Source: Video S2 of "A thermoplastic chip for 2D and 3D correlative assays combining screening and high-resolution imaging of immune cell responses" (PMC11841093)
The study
The authors make a disposable plastic microwell chip for microscopy, and use it to film primary human natural killer (NK) cells with tumour cells in 2D and 3D cultures.

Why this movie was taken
It accompanies the 2D cytotoxicity assay and its machine learning-based detection of dead tumour cells, which uses fluorescence and bright-field images. Adherent A549 human lung cancer cells share one microwell with NK cells. Bright field is grey; NK cells are magenta (CellTrace Yellow dye); A549 nuclei are blue (histone-mKate2); the dead cell marker is green (Sytox Green). The assay medium contains IL-2 and cetuximab. The NK pretreatment for this well is not stated. Wide-field imaging, every 3 min for 5 h; clock in minutes, 0 to 300; scale bar 50 µm. The whole well is at left. Late in the file a boxed region is enlarged at right in four labelled panels: NK cell and bright field, cell death label, detected dead cells (yellow numbered outlines), and merge.

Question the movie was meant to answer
Do tumour cells die in this well, when and where relative to the NK cells, and what signs of death can be seen in the fluorescence and bright-field images?

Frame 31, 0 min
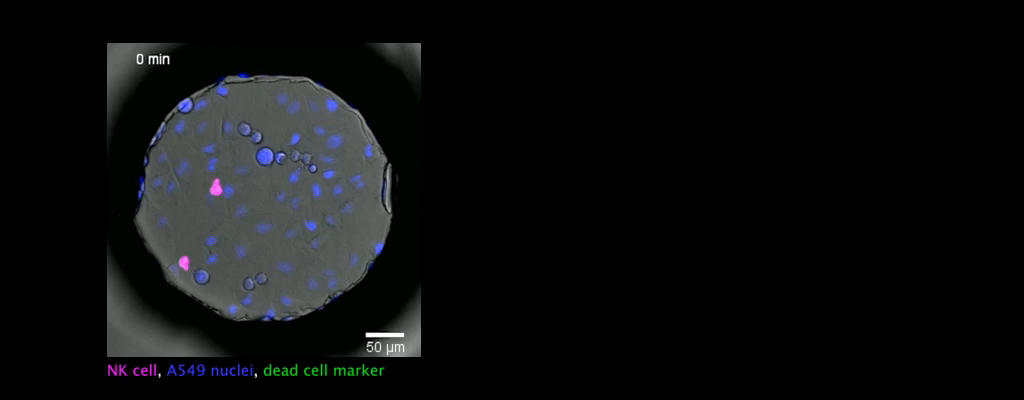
This well pits a few human NK cells against a lawn of A549 lung cancer cells. NK cells crawl over targets and weigh activating against inhibitory signals. Here cetuximab should tip the balance: it binds EGFR, which A549 cells are known to express, and its Fc end engages CD16 on NK cells, while IL-2 supports their cytotoxicity. A triggered NK cell typically releases perforin and granzymes into the contact, or engages death receptors. Sytox Green enters only once the plasma membrane fails and then lights up on DNA, so it reports a late step; rounding or blebbing in bright field may come earlier.

At time zero the A549 cells are mostly spread, with dozens of oval histone-mKate2 nuclei and barely visible cell borders. Several cells are round and refractile, some in a short chain. The larger ones with mKate2 signal could be mitotic, loosely attached or already stressed A549 cells; the smaller ones are harder to identify. CellTrace marks NK cells at only two sites, each about 15–20 µm long, so each may hold more than one cell. Targets vastly outnumber effectors. No Sytox signal is evident, so no tumour cell has detectably lost membrane integrity yet, including those near the NK cells.

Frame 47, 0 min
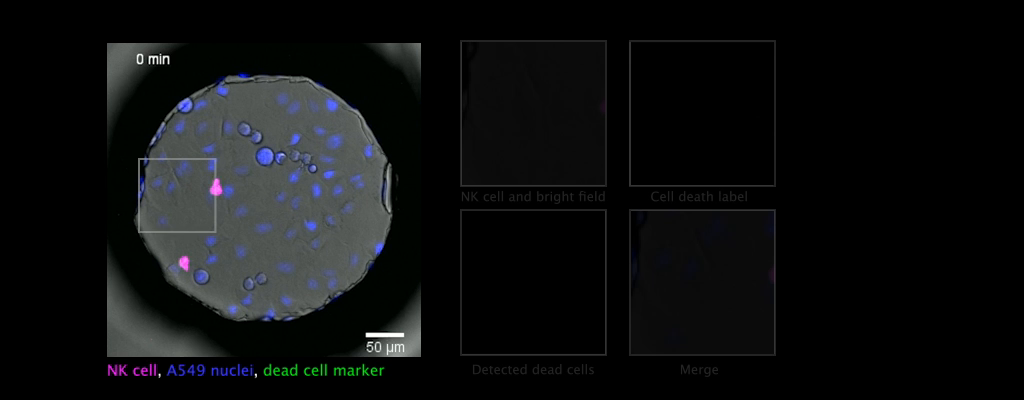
No biological time has passed: the clock still reads 0 min, so the NK and A549 cells are in the same state as before. What is new is a choice of neighbourhood, a patch of lawn about 100 µm across between the well wall and the upper of the two NK sites, which straddles the patch's inner border. Its handful of A549 cells carry flat, dim, oval histone-mKate2 nuclei and show no rounding or blebbing, so they look like attached, living targets, and none shows Sytox signal in the whole-well view. The enlarged panels are still fading in, so their darkness is not separate evidence of survival.

This makes a useful baseline, because the patch excludes the conspicuous round cells whose health was uncertain from the start. If a cell here later rounds up or takes in Sytox, that change will have arisen during the recording, though linking it to NK killing will still require seeing contact first.

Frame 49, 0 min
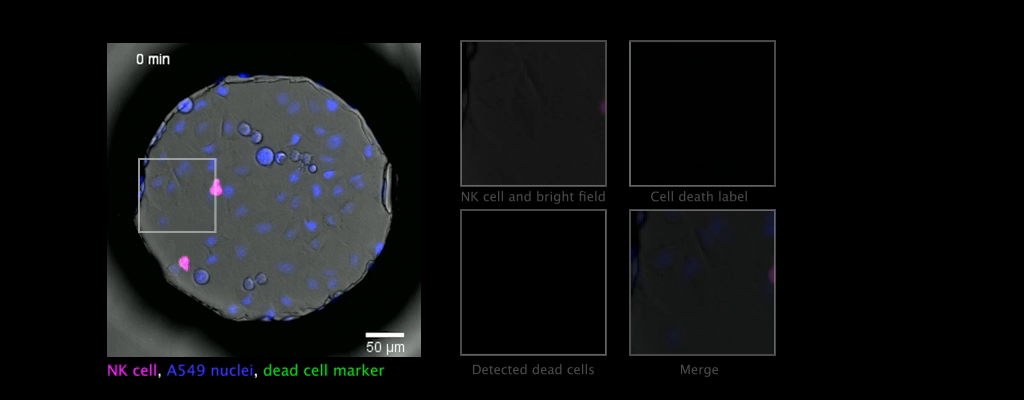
The NK and A549 cells have not changed, because the clock still reads 0 min; the enlarged views are only fading further in. They now resolve the starting layout a little better. The patch's A549 nuclei are smooth, dim histone-mKate2 ovals with no sign of condensation or fragmentation, and a faint bright-field line between them is probably a cell edge or fold in a spread, attached lawn. More mKate2-positive nuclei lie against the well wall.

Only the margin of the CellTrace-labelled NK cell reaches into the patch, roughly 35–55 µm from the nearer nuclei. That does not rule out contact: spread A549 cells extend well beyond their nuclei, and their thin borders are hard to see here, so the NK cell may already touch one of them. For the more distant cells near the wall, a hit would probably require the NK cell to crawl inward first.

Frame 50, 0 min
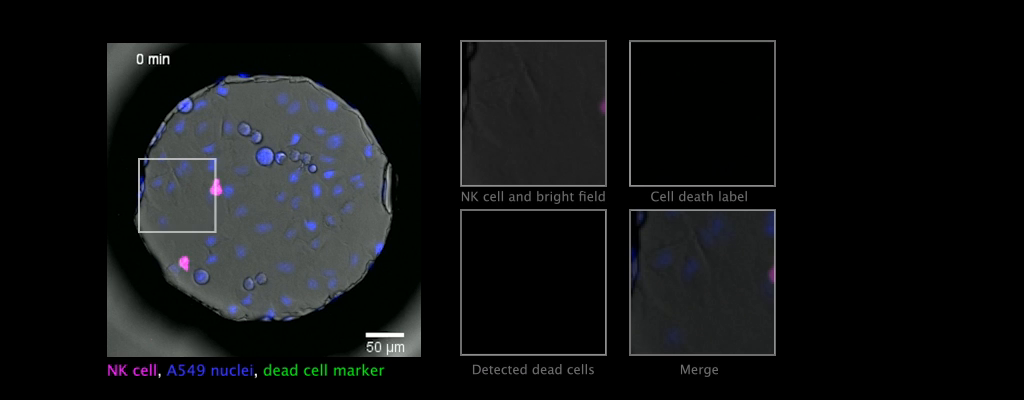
The clock still reads 0 min, so neither the NK cells nor the A549 cells have done anything new. As the merged view brightens, it adds one useful detail: a faint patch of histone-mKate2 signal lies only about 10 µm from the NK cell's margin. This is probably the dim or slightly out-of-focus nucleus of another A549 cell. If so, my earlier 35–55 µm for the nearer nuclei missed the closest candidate, and this NK cell may already be resting on or against a target's spread cytoplasm. A second nucleus sits about 15 µm away on its other side, just outside the patch.

Being close is not the same as being engaged, though. A still image cannot show whether CD16 has bound cetuximab or an immune synapse has formed. The lack of rounding, blebbing or Sytox signal in these neighbours means that any contact has not yet produced visible damage.

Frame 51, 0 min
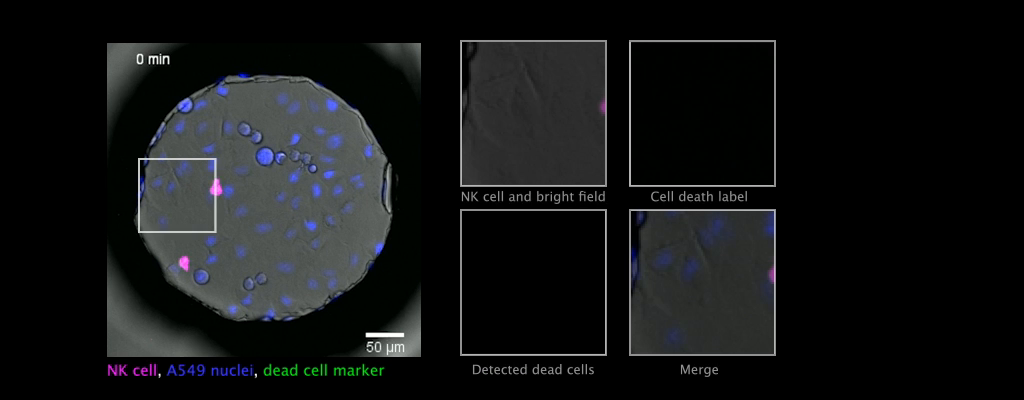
The clock still reads 0 min, so neither the NK cells nor the A549 cells have changed; the enlarged views are only brightening further. The faint histone-mKate2 patch beside the NK cell's margin persists as the view brightens, which supports an A549 nucleus lying close to it. Contact with that cell's cytoplasm remains possible but unproven.

The brighter merge also suggests that the mKate2 signal at the patch's upper edge is two dim nuclei, with centres only about 12 µm apart. They could belong to neighbouring cells, recent daughters or one binucleate cell, and no cell border is clear enough to decide. This matters for counting later deaths, because two Sytox-positive nuclei need not mean two separate kills. No Sytox signal or dead-cell outline is visible in the patch, consistent with intact membranes at the start.

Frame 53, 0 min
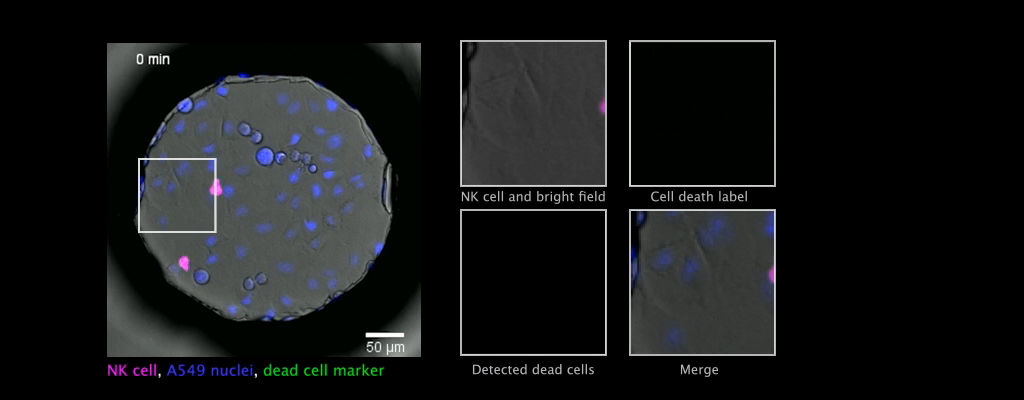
The NK and A549 cells still stand at their starting state, with the clock at 0 min; only the enlarged views have brightened. This gives the empty death panel more weight than when I set it aside during the fade-in: the A549 nuclei are now clearly visible by histone-mKate2 in the merge, yet no Sytox signal or dead-cell outline accompanies them. Their membranes therefore appear intact at the outset.

That does not exclude earlier damage. A target could already have received perforin and granzymes, or have caspases active, and still keep Sytox out. The smooth nuclei and flat, unblebbed cell surfaces give no hint of this, and the NK cell's margin is still the only CellTrace signal in the patch. Any later killing here would probably need this cell, or another arriving NK cell, to engage a target.

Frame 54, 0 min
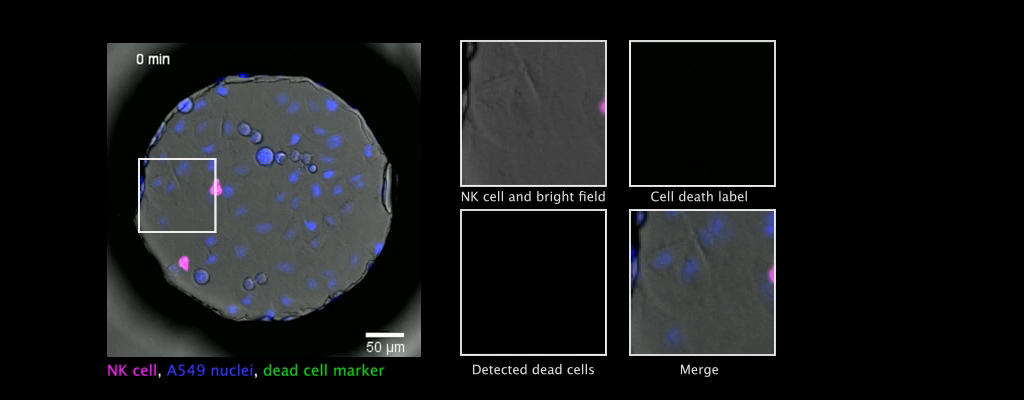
The NK and A549 cells have not changed, because the clock is still at 0 min and only the enlarged views have brightened a little more. The A549 cells therefore keep their baseline state: their histone-mKate2 nuclei are smooth, the lawn is flat, and the Sytox panel shows at most a faint, even background, with no nucleus-shaped signal and no dead-cell outline. That fits intact plasma membranes keeping the dye away from DNA.

The brighter merge also brings out a stronger mKate2 nucleus at the patch's inner border, roughly 35 µm from the NK cell's margin. This A549 cell is another possible target, although the nearer faint nucleus is still the closest candidate inside the patch. Whether the NK cell is crawling, resting or already attached cannot be told until time advances.

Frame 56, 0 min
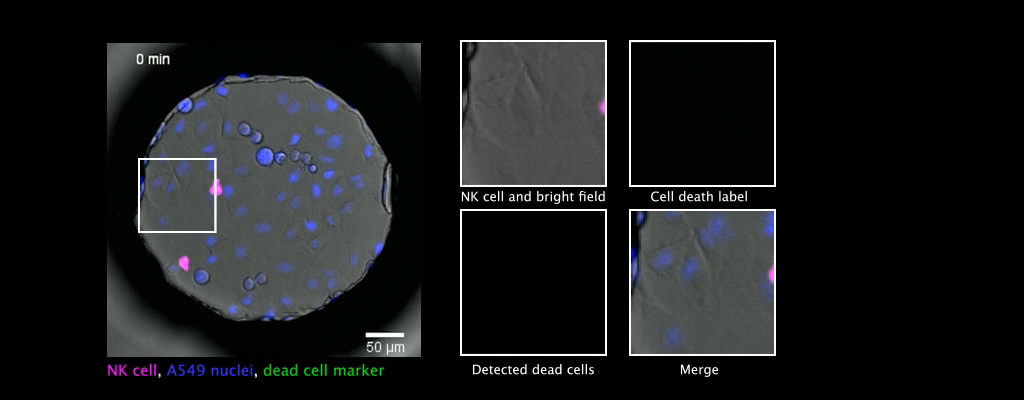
The NK and A549 cells are unchanged, as the clock still reads 0 min and only the brightness of the enlarged views has risen slightly. The A549 cells in the patch therefore remain at baseline, with smooth histone-mKate2 nuclei, a flat lawn, and no nucleus-shaped Sytox signal or dead-cell outline. The NK cell's margin is at the same spot beside its faint neighbouring nucleus.

Because no time has passed, this stillness says nothing about whether the NK cell is motile or already held at a synapse, or whether cetuximab has begun to trigger it through CD16. The repeated absence of Sytox is likewise one observation of intact membranes, not evidence that the targets have resisted attack.

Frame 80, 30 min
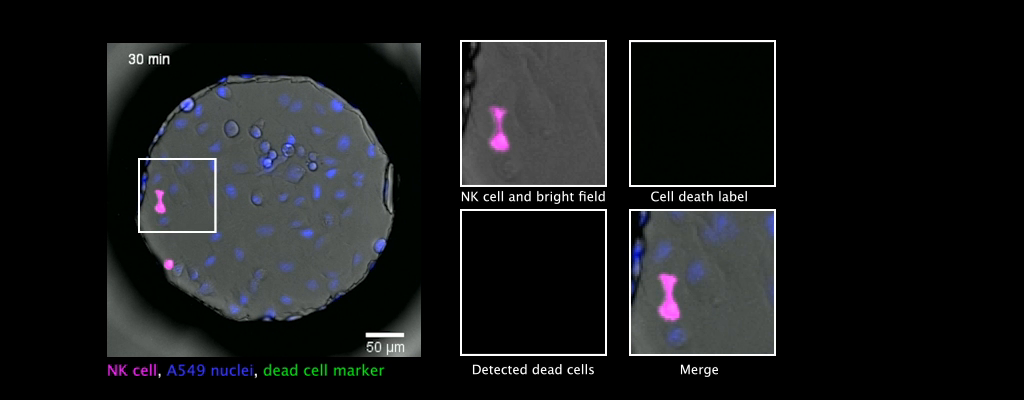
The upper NK cell is searching the lawn. It leaves its first A549 neighbour without visible damage, so it was not held in a stable synapse there. It covers nearly 40 µm by 3 min, then slows, trailing a tail that is probably its uropod. By 15 min it lies against the A549 nucleus nearest the patch's lower edge, and it overlaps that nucleus at 18–24 min. By 30 min it has stretched into a dumbbell about 34 µm long, one end extended the other way and its bulk still beside that nucleus. This could be scanning or adhesion to the target. The target's outline now looks slightly rounder, but Sytox stays absent, so killing is unproven. The detector's single outline, at 15 min, falls on the NK cell itself without Sytox and is gone at the next time point, so it is a false call.

The lower NK cell docks at the well wall by 9 min and stays against a dim-nucleus A549 cell. Beside it, a rounded A549 cell cleaves by 9–12 min and its daughters flatten. The large round cell mid-well becomes lobed and blebbed, through either division or stress. Rounding or blebbing alone is therefore weak evidence of death here.

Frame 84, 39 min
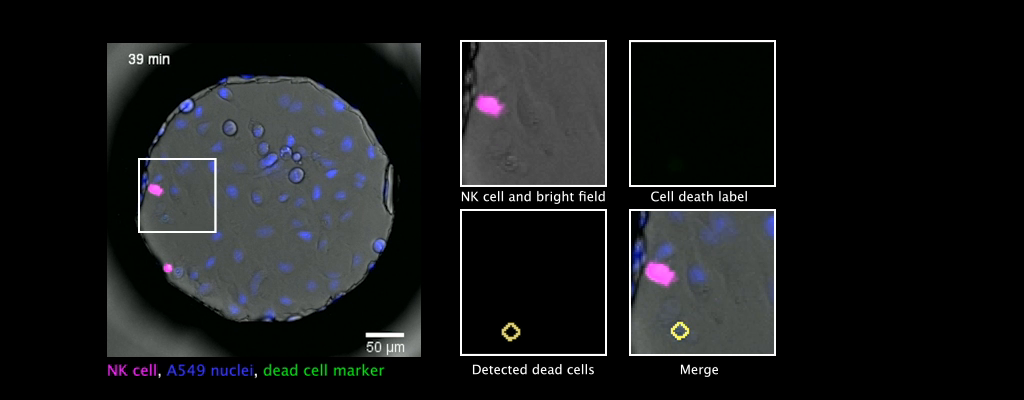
The NK cell appears to have made its first kill in the patch and moved on. At 33 min its body still presses against the lower A549 cell, with a thin extension reaching toward the nucleus near the wall. By 36 min it has let go, and its body has shifted about 22 µm to lie beside that nucleus, the next potential target.

The abandoned A549 cell is already ring-like in bright field at 33 min; it turns granular and bleb-like, and its mKate2 nucleus becomes uneven, then fades. A trace of Sytox rises just above background at 36 min. It is clearer at 39 min, when the detector outlines the cell, so its membrane has begun to fail. The slight rounding at 30 min was therefore probably early damage.

Leakage roughly 20 min after contact at 15 min favours perforin and granzymes over usually slower death receptors, probably aided by cetuximab-CD16, though neither is imaged. The timing resembles an example in which an NK cell killed an antibody-coated B-cell target about 21 min after contact (PMC6122987). More distant A549 cells in the patch show no such change.

At the lower site, the A549 cell beside the docked NK cell also becomes ring-like and blebbed by 33–39 min, still without Sytox.

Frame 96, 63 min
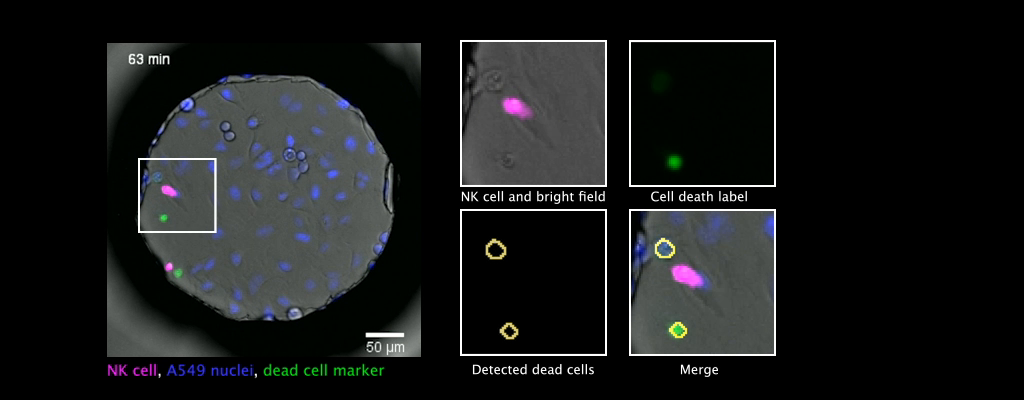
The upper NK cell is killing serially: a second A549 target dies in the patch while the first death is confirmed. The first victim's Sytox signal brightens steadily into a compact spot, as expected when dye keeps entering through a failed membrane and binds condensed DNA.

The NK cell's body begins to move inward at about 45–48 min, but its trailing end stays within a few micrometres of the near-wall target until 57 min. That target is granular and blebbed by 54–57 min, just as faint Sytox first appears; its mKate2 nucleus looks mottled, and the detector outlines it at 63 min, after the NK cell has pulled away. Leakage about 21 min after contact at 36 min again fits a delivered lethal hit, probably granule-mediated. The NK cell's front already touches or overlaps a third nucleus by about 57 min; that cell looks narrower and sharper-edged but excludes Sytox.

At the lower site, the A549 cell beside the other NK cell starts taking up Sytox at 42–45 min, more than 30 min after the NK cell docked there, and is strongly positive by 63 min. By contrast, two round mid-well cells each split into two Sytox-negative bodies by about 54 min, probably by mitosis.

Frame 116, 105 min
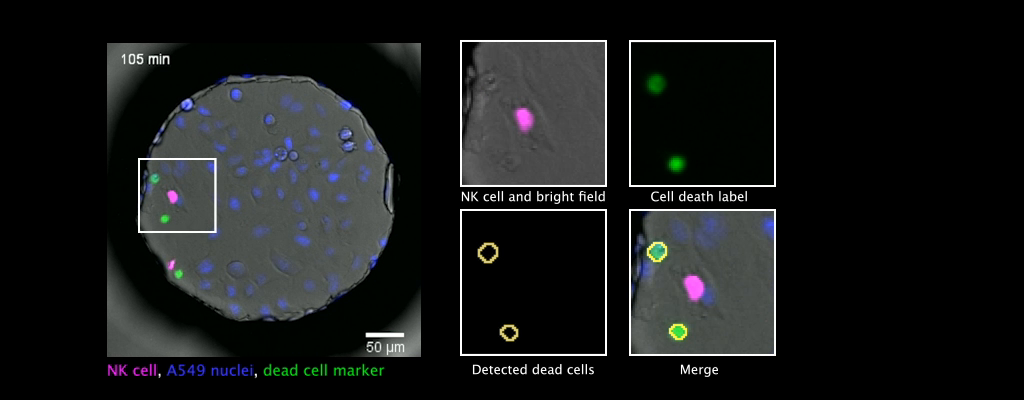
The upper NK cell is now lingering on its third A549 target rather than moving on. From 63 to 105 min it stays beside the same nucleus, first drawing out a thin process along it, then pulling it in and rounding up by 105 min. This looks like sustained adhesion or synapse formation. The target keeps its mKate2 nucleus and excludes Sytox after more than 40 min, longer than either earlier victim, though its edges now look rougher and may be retracting. The delay could reflect a weaker hit, target repair or partly spent granules.

The second victim's Sytox signal climbs gradually, confirming its death; its slower, more diffuse staining suggests gradual leakage or less condensed DNA. The lower NK cell stays beside its dead target without another visible kill.

Far from the NK cells, an A549 cell rounds up by 84 min and becomes two Sytox-negative bodies by 105 min, while the earlier rounded pair flattens, supporting mitosis among unattacked cells.

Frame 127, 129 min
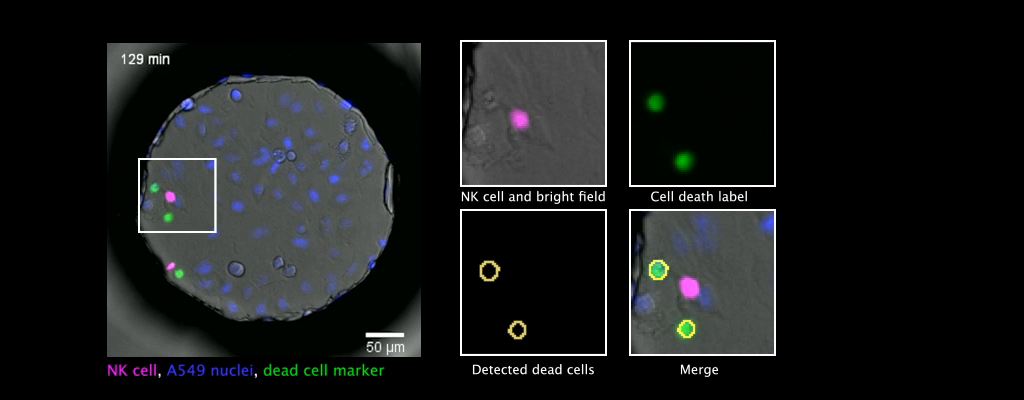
The upper NK cell stays on its third A549 target without visibly killing it. It stretches along the target from about 114 to 123 min, then pulls in and rounds up by 129 min, which may be continued adhesion with attempts to detach. After more than an hour beside it, the target keeps its mKate2 nucleus and excludes Sytox, so close contact has not ensured a rapid kill.

A different A549 cell is spreading into the space between the two dead cells. Its mKate2 nucleus advances roughly 20 µm along the wall from 105 to 129 min, behind a granular, bleb-edged front that reaches the first victim's remains. Directed advance with an intact nucleus and no Sytox fits a living cell crawling by ruffles or protrusive blebs better than early death. Both dead nuclei shift as it moves in, the near-wall one by about 13 µm and the other by about 6 µm, so the living neighbour is probably pushing or dragging them.

Far from the NK cells, an A549 cell rounds up, pinches at 123 min and forms two Sytox-negative bodies by 129 min, as expected for cytokinesis.

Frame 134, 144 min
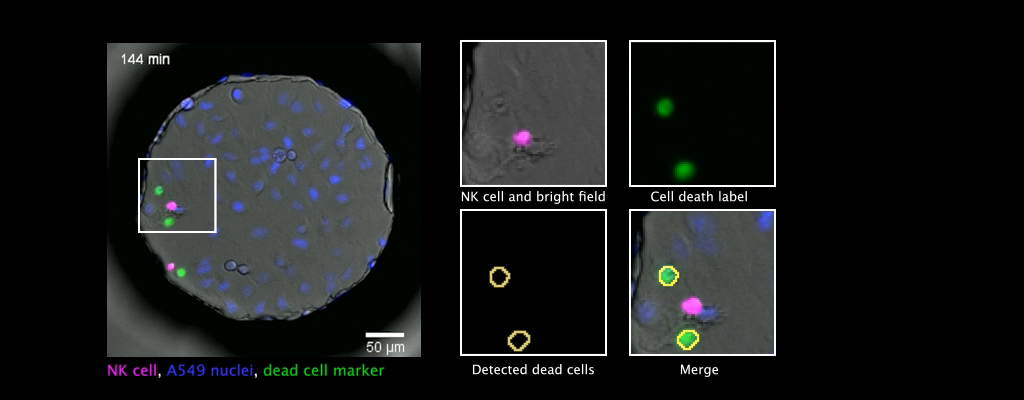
The third A549 target now appears to be dying beneath the NK cell. The NK cell spreads over its mKate2 nucleus by 138–141 min, dimmer and rougher-edged, then becomes compact again by 144 min. Over that last step the target turns dark-edged, granular and apparently retracted, while still excluding Sytox. Bright field is thus probably catching cytoskeletal collapse and blebbing before membrane rupture, almost 90 min after the first overlap at about 57 min; whether the hit was slow, cumulative or late cannot be seen. The neighbouring dead nucleus jumps about 12 µm away in the same 3 min, perhaps displaced by this contraction.

The near-wall A549 cell keeps a whole, Sytox-negative mKate2 nucleus and advances a few micrometres more, still with a ruffled, bleb-edged front that smooths toward 144 min. It is evidently a living cell spreading over the ground around the dead ones, which shows that a granular, blebbed margin can also belong to a migrating cell.

Away from the NK cells, a large round A549 cell cleaves into two by 132 min and the earlier pair flattens, all Sytox-negative, as expected for mitosis and respreading.

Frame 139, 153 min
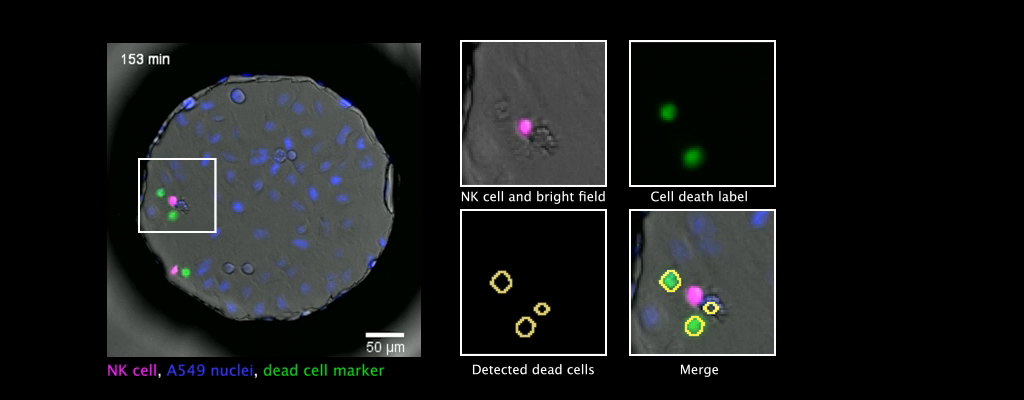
The third A549 target is now dying in contact with the upper NK cell. It retracts from 144 min into a compact cluster of blebs by 150 min, while its mKate2 nucleus becomes broken up and fainter. The detector outlines a small spot there at 153 min although no Sytox is evident, so the call may rest on bright-field texture or very weak dye entry. Blebbing before obvious membrane failure looks apoptotic, probably caspase-driven contraction.

This comes about 90 min after contact, versus roughly 20 min for the earlier victims. In other work, NK cells shift from granule to slower death-receptor killing late in a series; that could apply here but is untested. The NK cell rounds up yet stays against the corpse. The first victim's nucleus moves about 10 µm back toward them, so tethering or dragging fits better than my earlier outward displacement.

Far from the NK cells, paired daughters separate and another A549 cell rounds up, probably for mitosis; all exclude Sytox.

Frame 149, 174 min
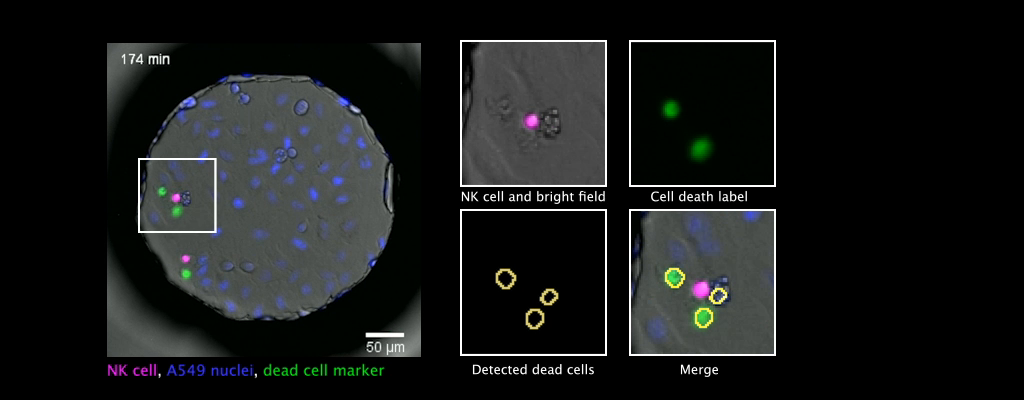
The third A549 target is falling apart while its membrane still holds, which strengthens the apoptotic reading. Its blebs stay loosely spread at 159 min, then draw into a compact cluster of vesicle-like bodies by 174 min, with mKate2 still among them but no Sytox. The first two victims showed Sytox within minutes of visible damage; this one has excluded it for about 30 min since retracting, as expected if caspases dismantle the cell before its membrane leaks. The detector's outline lapses at 156 min and returns by 165 min without Sytox, making bright-field texture or nuclear change a likelier basis than dye entry.

The upper NK cell stays compact against the remains. It and the first victim's nucleus shift a few micrometres in the same direction, supporting physical linkage.

The lower NK cell crosses its corpse at 159–165 min and settles about 21 µm, centre to centre, from the nearer of two paired A549 nuclei. By 171–174 min that nucleus has become shorter and separates from its partner, and small clear vesicles lie beside it and against the NK cell, so a new target is probably being damaged across its spread cytoplasm.

Far away, a long-rounded A549 cell cleaves by 168 min, another rounds up, and an earlier pair flattens, all Sytox-negative.

